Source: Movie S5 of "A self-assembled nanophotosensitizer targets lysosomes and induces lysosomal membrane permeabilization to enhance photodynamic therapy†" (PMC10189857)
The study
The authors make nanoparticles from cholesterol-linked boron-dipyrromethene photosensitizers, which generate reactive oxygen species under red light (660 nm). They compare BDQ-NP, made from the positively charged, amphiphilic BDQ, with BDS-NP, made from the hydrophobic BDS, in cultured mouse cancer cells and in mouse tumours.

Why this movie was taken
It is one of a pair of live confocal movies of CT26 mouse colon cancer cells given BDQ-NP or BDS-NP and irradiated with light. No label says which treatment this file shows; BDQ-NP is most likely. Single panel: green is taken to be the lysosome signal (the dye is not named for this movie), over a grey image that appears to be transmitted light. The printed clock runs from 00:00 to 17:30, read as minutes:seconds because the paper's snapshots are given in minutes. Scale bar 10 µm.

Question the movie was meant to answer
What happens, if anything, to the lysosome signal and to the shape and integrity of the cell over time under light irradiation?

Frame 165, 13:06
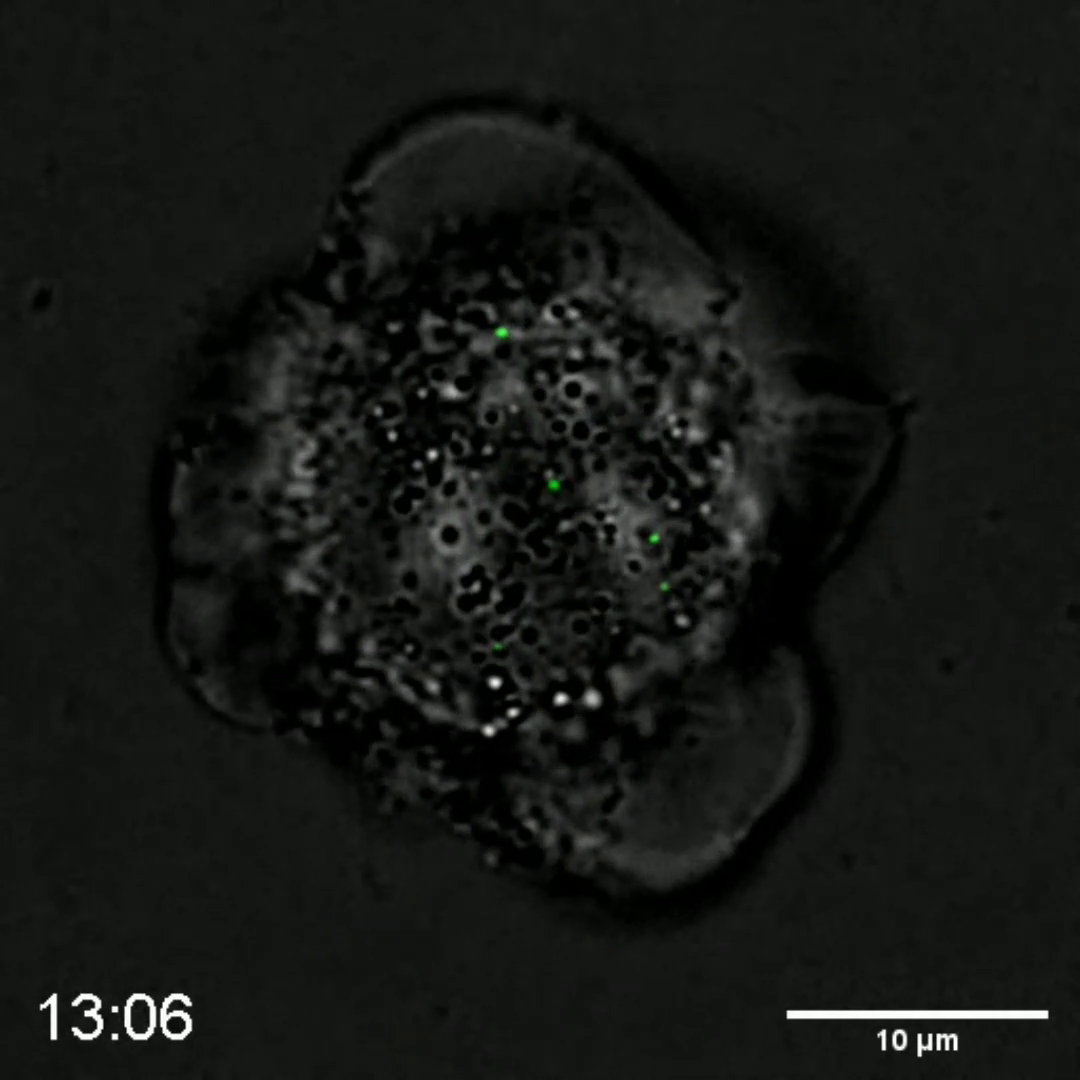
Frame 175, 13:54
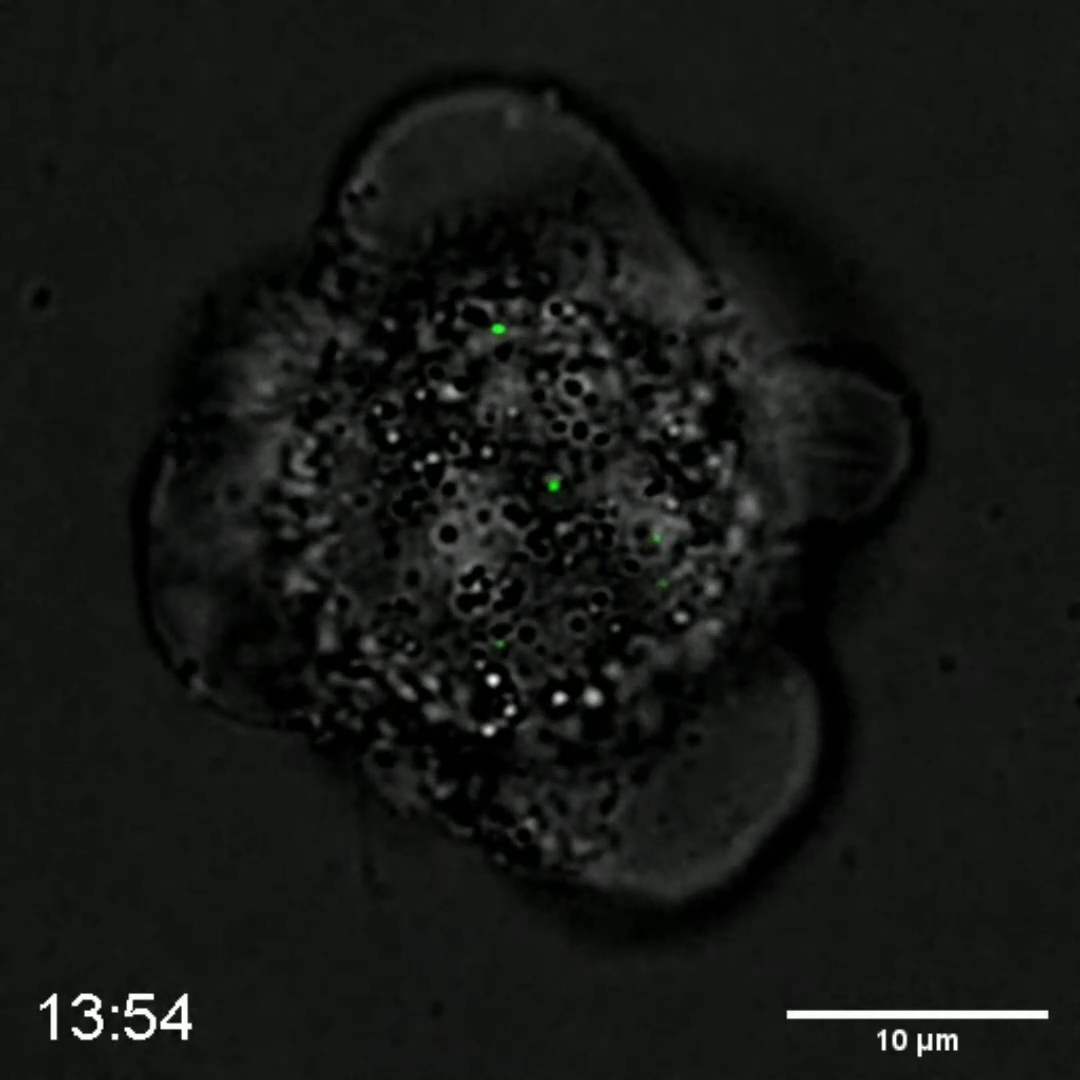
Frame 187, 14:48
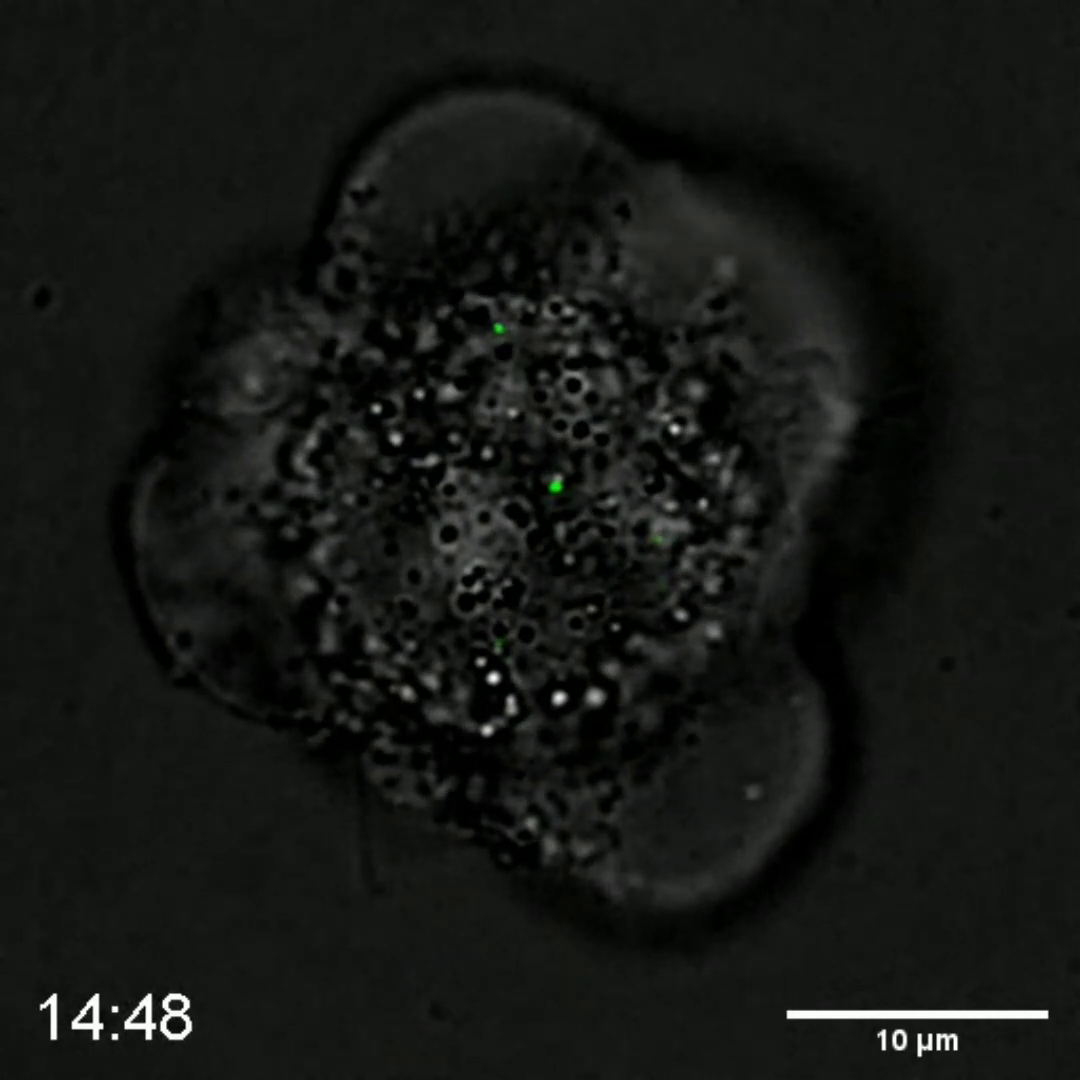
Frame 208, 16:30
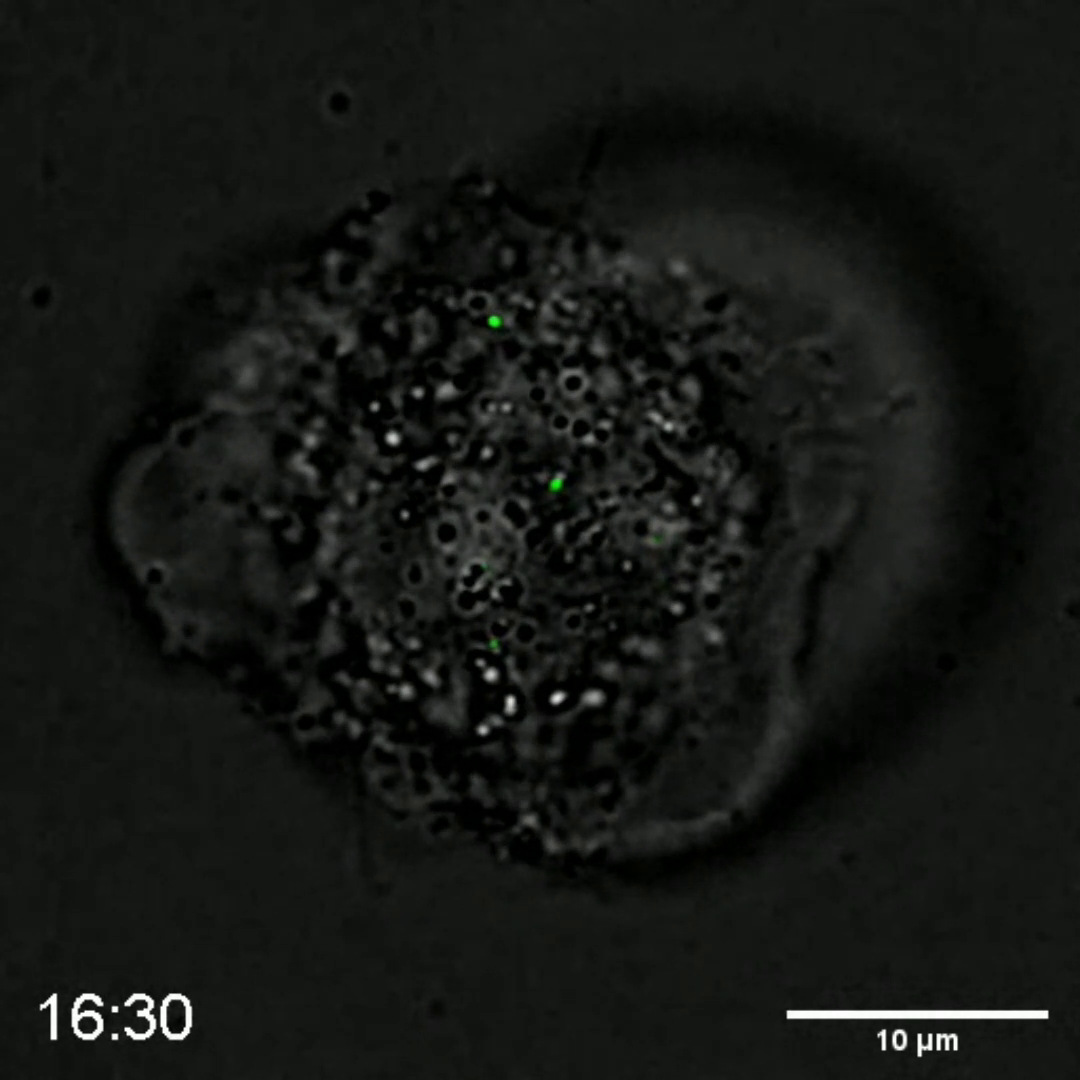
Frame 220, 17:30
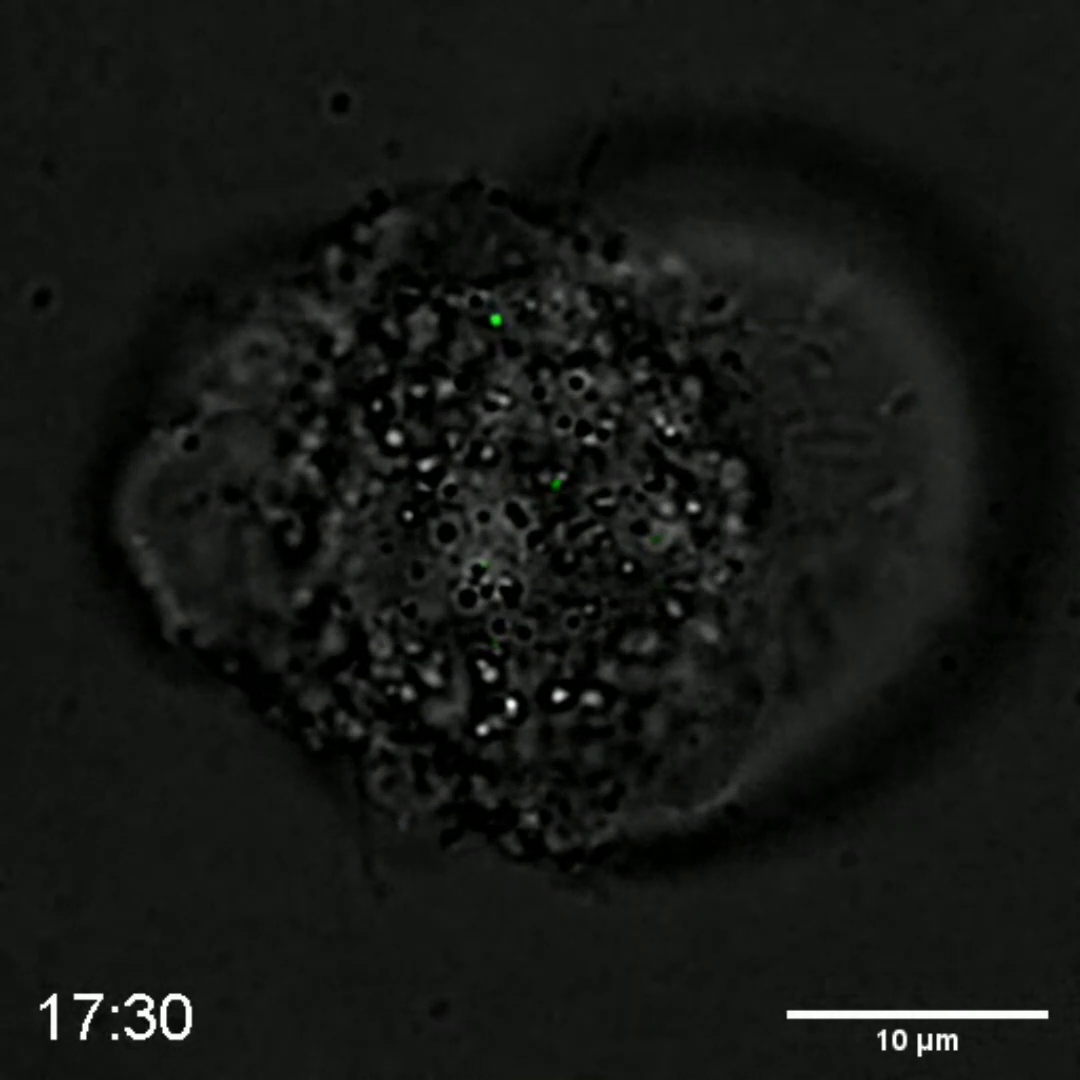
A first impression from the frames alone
Separate blebs empty into one giant bleb, with a volume transfer completed within one six-second step. Seen: the right lobe draws back from 14:00. The cleft between the top dome and the bulge opens by 14:48. In the next clock step the top dome drops by about 2.5 µm and the bulge jumps outward, while the projected outline area is about unchanged. Persistent granules in the core stay in place, so a stage jump is unlikely. Established: pressure balanced by surface tension is lower in a wider, less curved dome. Inference: once their bases connect, blebs coarsen like joined bubbles, so final shape depends on which bases become connected as well as on local cortical damage. The abrupt switch suggests a valve-like opening, probably the last row of membrane-cortex links peeling. Bulge height is not visible, so volume conservation is not shown.

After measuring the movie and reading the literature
Cell-surface bubbles merge and drain into one
In one light-damaged cancer cell, one of four merging surface bubbles shrank abruptly within seconds while its neighbour grew by almost the same visible area, on the way to a single giant bulge.

Whether fluid really passed between the blebs is untested: there is no dye, no depth information and no cortex marker. What follows is what the outlines show in one cell.

The cell, identified by Fig. 3b as BDQ-NP plus light, loses its lysosome signal and swells into membrane blisters. Four mergers are seen. From 12:24 two upper blebs join to form the top dome, with no draining measured. From 14:06 the right lobe collapses while the outline above it swells. At 14:48 the cleft between dome and upper-right bulge runs up the dome's flank and a bright junction spot disappears; in the next 6 s step the dome roof falls 1.7-2.4 um, the dome side loses 23.7 um2 and the bulge side gains 21.2. Later the lower-right lobe recedes slowly into the bulge. So paired loss and gain is seen in 2 of 4 mergers, and an abrupt transfer in 1 of 4. In that one, 62% of the loss falls in a single step and there is a visible tail. Core granules, debris and brightness are steady, so this is not drift or a global focus change.

The simplest account is that the attached strip between dome and bulge lets go and two compartments become one. Some measurements weaken it. Total area had been growing and merely paused, so some loss out of plane or out of the cell is possible. The bulge was already growing. The edge tracker misjumps at other steps. The pressure argument fails its only available test before opening: dome radius 5.7 um against 5.1 for the bulge, with an unreliable bulge arc. A pressure drop felt across the whole cell is not favoured, since only one of two separate lobes turned from growth to shrinkage, and not sharply.

The BDS-NP movie shows no blebs in the frames viewed, so repetition in another cell is untested.

In the passages read, the source paper says only that these cells 'produced many bubbles'; its 10 and 15 min panels bracket the dome event without showing it. Blebs of injured tumour cells fusing into big blebs is in print for silver-treated glioblastoma (PMC6733836). What remains new is the timing and area balance of one abrupt event, in a limited search of open papers: a clear case of a known kind.

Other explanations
1. Independent dome retraction by a re-formed contractile cortex, with coincidental bulge growth (about 5%). For: contractile retraction is established behaviour of blebs; the bulge was already growing. Against: about 2 um in 6 s is fast, and the bulge jumps in the same step.

2. Dome rupture and leakage to the medium (about 4%). For: the cell is dying, and total outline area stops growing for three steps. Against: the bulge jumps outward in the same step.

3. Reshaping in 3D without transfer, the dome tilting out of focus as the bulge lifts (about 10%). For: the bulge is out of focus, its height is unknown, and merger 1 shows no draining. Against: the dome's left base and core granules stay put while the roof drops. Not excluded without z-stacks.

4. Drift, focus jump, splice or compression (under 1%). Against: registration, brightness and repeat-frame checks.

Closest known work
Nearest: PMC6733836 (opened by keyword): silver-treated U251 glioblastoma cells in bright-field time-lapse; several blebs 'tended to fuse together during time forming big blebs'. Same: coalescence of irreversible blebs in injured tumour cells. Differs: agent and cell type, and no step-resolved emptying in the passages read. Its video was not seen. What is left as new: the timing of one abrupt dome collapse with area-matched neighbour growth, in one photodamaged cell.

PMC6391022 (opened by keyword, no match; abstract): bleb inflation by redistribution at constant cell volume in zebrafish germ cells. Related principle, no bleb-to-bleb transfer found.

PMC5709380 (opened by keyword): single-bleb growth model with adhesion rupture; no merging passage found.

PMC4111512, PMC6586354, PMC8293990 (opened by keyword): toxin or pyroptotic blebbing; no merging passage found.

PMC4632591 (not opened; abstract): bleb retraction by cortex reformation, the basis of rival 1.

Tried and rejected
Stage jump and focus jump (rejected). Spliced or repeated frames (repeats found but harmless). Curvature test of the Laplace explanation (before opening the order is not as predicted; bulge fits unstable). Inner-edge area (fails where the outline hugs the dark core, so the outer halo was used; inner-edge total fell 568 to 550 um2 over frames 187-189, a check, which I do not trust for that reason). Whole-cell pressure coupling (1 of 2 lobes, weak). The other confocal movie as a replicate (no blebs).

